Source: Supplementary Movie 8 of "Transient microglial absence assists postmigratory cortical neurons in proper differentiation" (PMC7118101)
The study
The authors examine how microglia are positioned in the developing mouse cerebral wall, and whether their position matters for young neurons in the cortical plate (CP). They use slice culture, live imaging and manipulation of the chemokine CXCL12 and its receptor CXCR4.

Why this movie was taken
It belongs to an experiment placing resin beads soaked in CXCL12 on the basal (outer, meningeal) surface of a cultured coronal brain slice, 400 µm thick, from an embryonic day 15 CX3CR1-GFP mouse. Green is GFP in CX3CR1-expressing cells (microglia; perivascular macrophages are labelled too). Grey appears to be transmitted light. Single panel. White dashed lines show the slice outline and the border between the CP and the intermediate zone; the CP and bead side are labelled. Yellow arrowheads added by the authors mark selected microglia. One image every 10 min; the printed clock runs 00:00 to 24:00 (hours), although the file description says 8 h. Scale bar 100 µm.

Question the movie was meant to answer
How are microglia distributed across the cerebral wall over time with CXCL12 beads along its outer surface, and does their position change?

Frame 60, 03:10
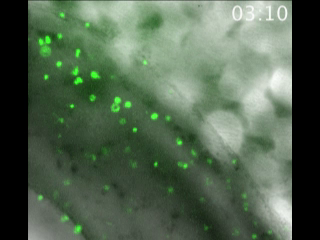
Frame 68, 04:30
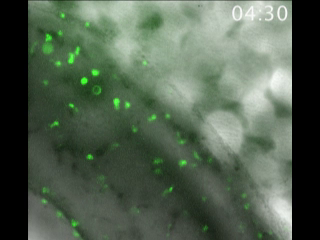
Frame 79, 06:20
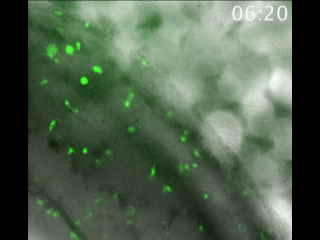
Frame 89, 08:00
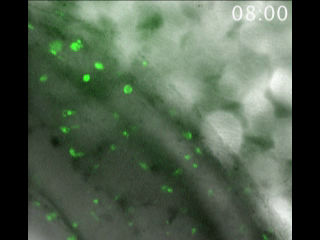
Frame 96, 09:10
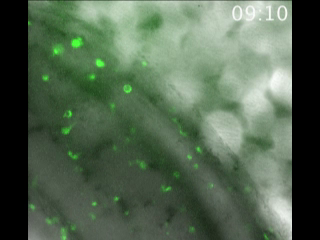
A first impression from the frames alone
Possible microglial cannibalism, then digestion, then division: a vacuolated cell is lost against bright neighbours, a survivor hollows, refills and splits. Seen: at 03:10 one trio member is mottled and ring-like. At 03:50 it is lobed, at 04:30 it is confluent with the bright cell beside it, and by 05:30 it is no longer separate. One of the two survivors is vacuolated by about 07:20 and hollow at 08:00-10:20. It refills by 11:40 and becomes two dimmer bodies by 12:30-12:50. The notes treat these as separate events. Inference: a failing microglial cell was engulfed, held in a large phagosome, cleared over about 3-4 h, and the eater then divided. Phagocytosis by embryonic microglia is established; homotypic engulfment followed by division in the CP would be notable. The weak point is which of the two survivors hollowed, because they touch and realign around 06:20.

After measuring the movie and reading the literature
Hollow microglia vanish suddenly; eating neighbours is not shown
In this brain-slice movie three hollow microglial cells that were followed each dropped out of view within one 10-minute step, one of them with no bright neighbour, so the claim that one was eaten by its neighbour is not supported; a fourth hollow cell filled in again and became two bodies, which may be a division.

The proposal was that a microglial cell ate a failing neighbour, digested it for hours and then divided. The needed tests (depth stack, death dye, second colour, nuclear marker) cannot be run on this movie. The shapes are mostly real; the story joining them is not supported.

The failing cell starts solid, mottles from about 02:20, is a ring by 03:10, becomes lobed and is a ring again at 04:00-04:10. It is whole at frame 66 and gone at 67. The pair loses 44% of its GFP in that step, about one cell's worth, while the neighbour's own position does not brighten and saturated pixels drop. The neighbour then moves into the vacated place, which explains most of the apparent merger.

Of four ring cells followed, three dropped out in one 10-min step and one refilled. One of the three losses, at frames 69-70, was clearly isolated, so a ring can be lost with no bright eater beside it. Evidence against bursting must be given equal weight. Two losses share one step, two other cells dimmed then to 0.62-0.65, and the isolated ring had faded beforehand; a depth change could do this. A pale disc elsewhere seemed to fade slowly. After the loss the box recovered by 25% for about 40 min before falling, so some debris uptake, or a quenched engulfed cell, is not excluded. I put lysis at 45%, depth change or collapse at 30%, live engulfment at 10%.

The two survivors touch and trade brightness at frames 76-82, so which one later hollowed is unknown. The later cell is solid at 86, hollow at 88-105, compact at 111-112 and two bodies from 117, both present at 144. Division is an even bet: the sequence fits, but summed signal halves at separation and there is no nuclear marker. Its cavity appears about 3.5 h after the loss and after a solid stage, a poor match to a phagosome holding the lost cell. At least two wild-type cells in Movie 6 also hollow and refill while travelling, without beads or partner.

The source paper reports recruitment and return, not these events, in the text searched, Fig. 4 and the supplements searched; the Supplementary Fig. 9 image was not viewed. Nearest is zebrafish work where vacuolated microglia round up, burst and are cleared by other microglia (PMC11524473). What is left as new is one mouse cell that may recover and divide, so interest is low to modest.

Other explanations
Percentages for A's loss exclude each other: lysis 45 (of which about 20 with later debris uptake by the neighbour), depth/collapse 30, live engulfment 10, undecided 15.
Live engulfment then digestion (10%). FOR: contact; 25% recovery of GFP in the box; acid quenching could hide transfer. AGAINST: one-step loss; an isolated ring does the same (1 of 3); the neighbour's own position gains nothing at once; the later cavity appears at about frame 88, some 3.5 h after the loss and after a solid stage at 86.
Burst then debris uptake (about 20%, inside lysis). FOR: the neighbour occupies the site over about an hour; transient recovery. AGAINST: no visible cargo; recovery is gone by frame 75.
Focus/depth change or vacuole collapse (30%). FOR: shared time step and prior fading. AGAINST: most bright cells are steady.
Phagosome with unlabelled cargo as the cause of rings. FOR: reversible rings in Movie 6. AGAINST: cargo not seen. Untested.
Culture or osmotic stress vacuolation. FOR: several round hollow cells in the bead slice. AGAINST: rings in Movie 6 without beads; reversible. Untested.
Two bodies as overlap or a second cell rising in depth instead of division (about 40%).

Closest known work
PMC11524473 (opened, passages), nearest. Same: zebrafish embryonic microglia carry GFP-negative vacuoles, round up, suddenly lose label (necroptotic burst) and other microglia take up their debris. Differs: two-colour proof there; no vacuolated cell was seen to become vacuole-free, and eating of living microglia was not detected. Left as new here: at most one hollow mouse cell that refills and may divide, and sudden ring loss in mouse slice.
PMC9592609 (opened, passages): mouse microglia take up microglial debris in culture but almost never in vivo, where astrocytes do. Differs: its in vivo tests are of inducible-Cre mouse brain, not embryonic slices.
PMC11527359 (abstract only): primer on PMC11524473.
PMC9674339 (abstract only): zebrafish microglia engulf one apoptotic neuron at a time; different cargo.
PMC7118101 (source, opened): not reported.

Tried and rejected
Repeated frames: 1-20 and 41-59 are near-identical held frames; steps 60-118 are unaffected. Saturation hiding a transfer: saturated pixels fell with the loss. Whole-field brightness loss at 66-67: most bright cells kept 0.80-0.97, but 2 others fell to 0.62-0.65, so a local depth change stays open. Stage shift: registration returned zero for every pair, so no weight is given. Outline merger as proof of engulfment: rejected, the neighbour moves into the place. Lobing as proof of division: rejected, ring A was lobed and became a ring again. Naming the survivor that hollowed: failed. First script failed on an import. Not possible here: z-position, death dye, nuclear marker, two-colour test.

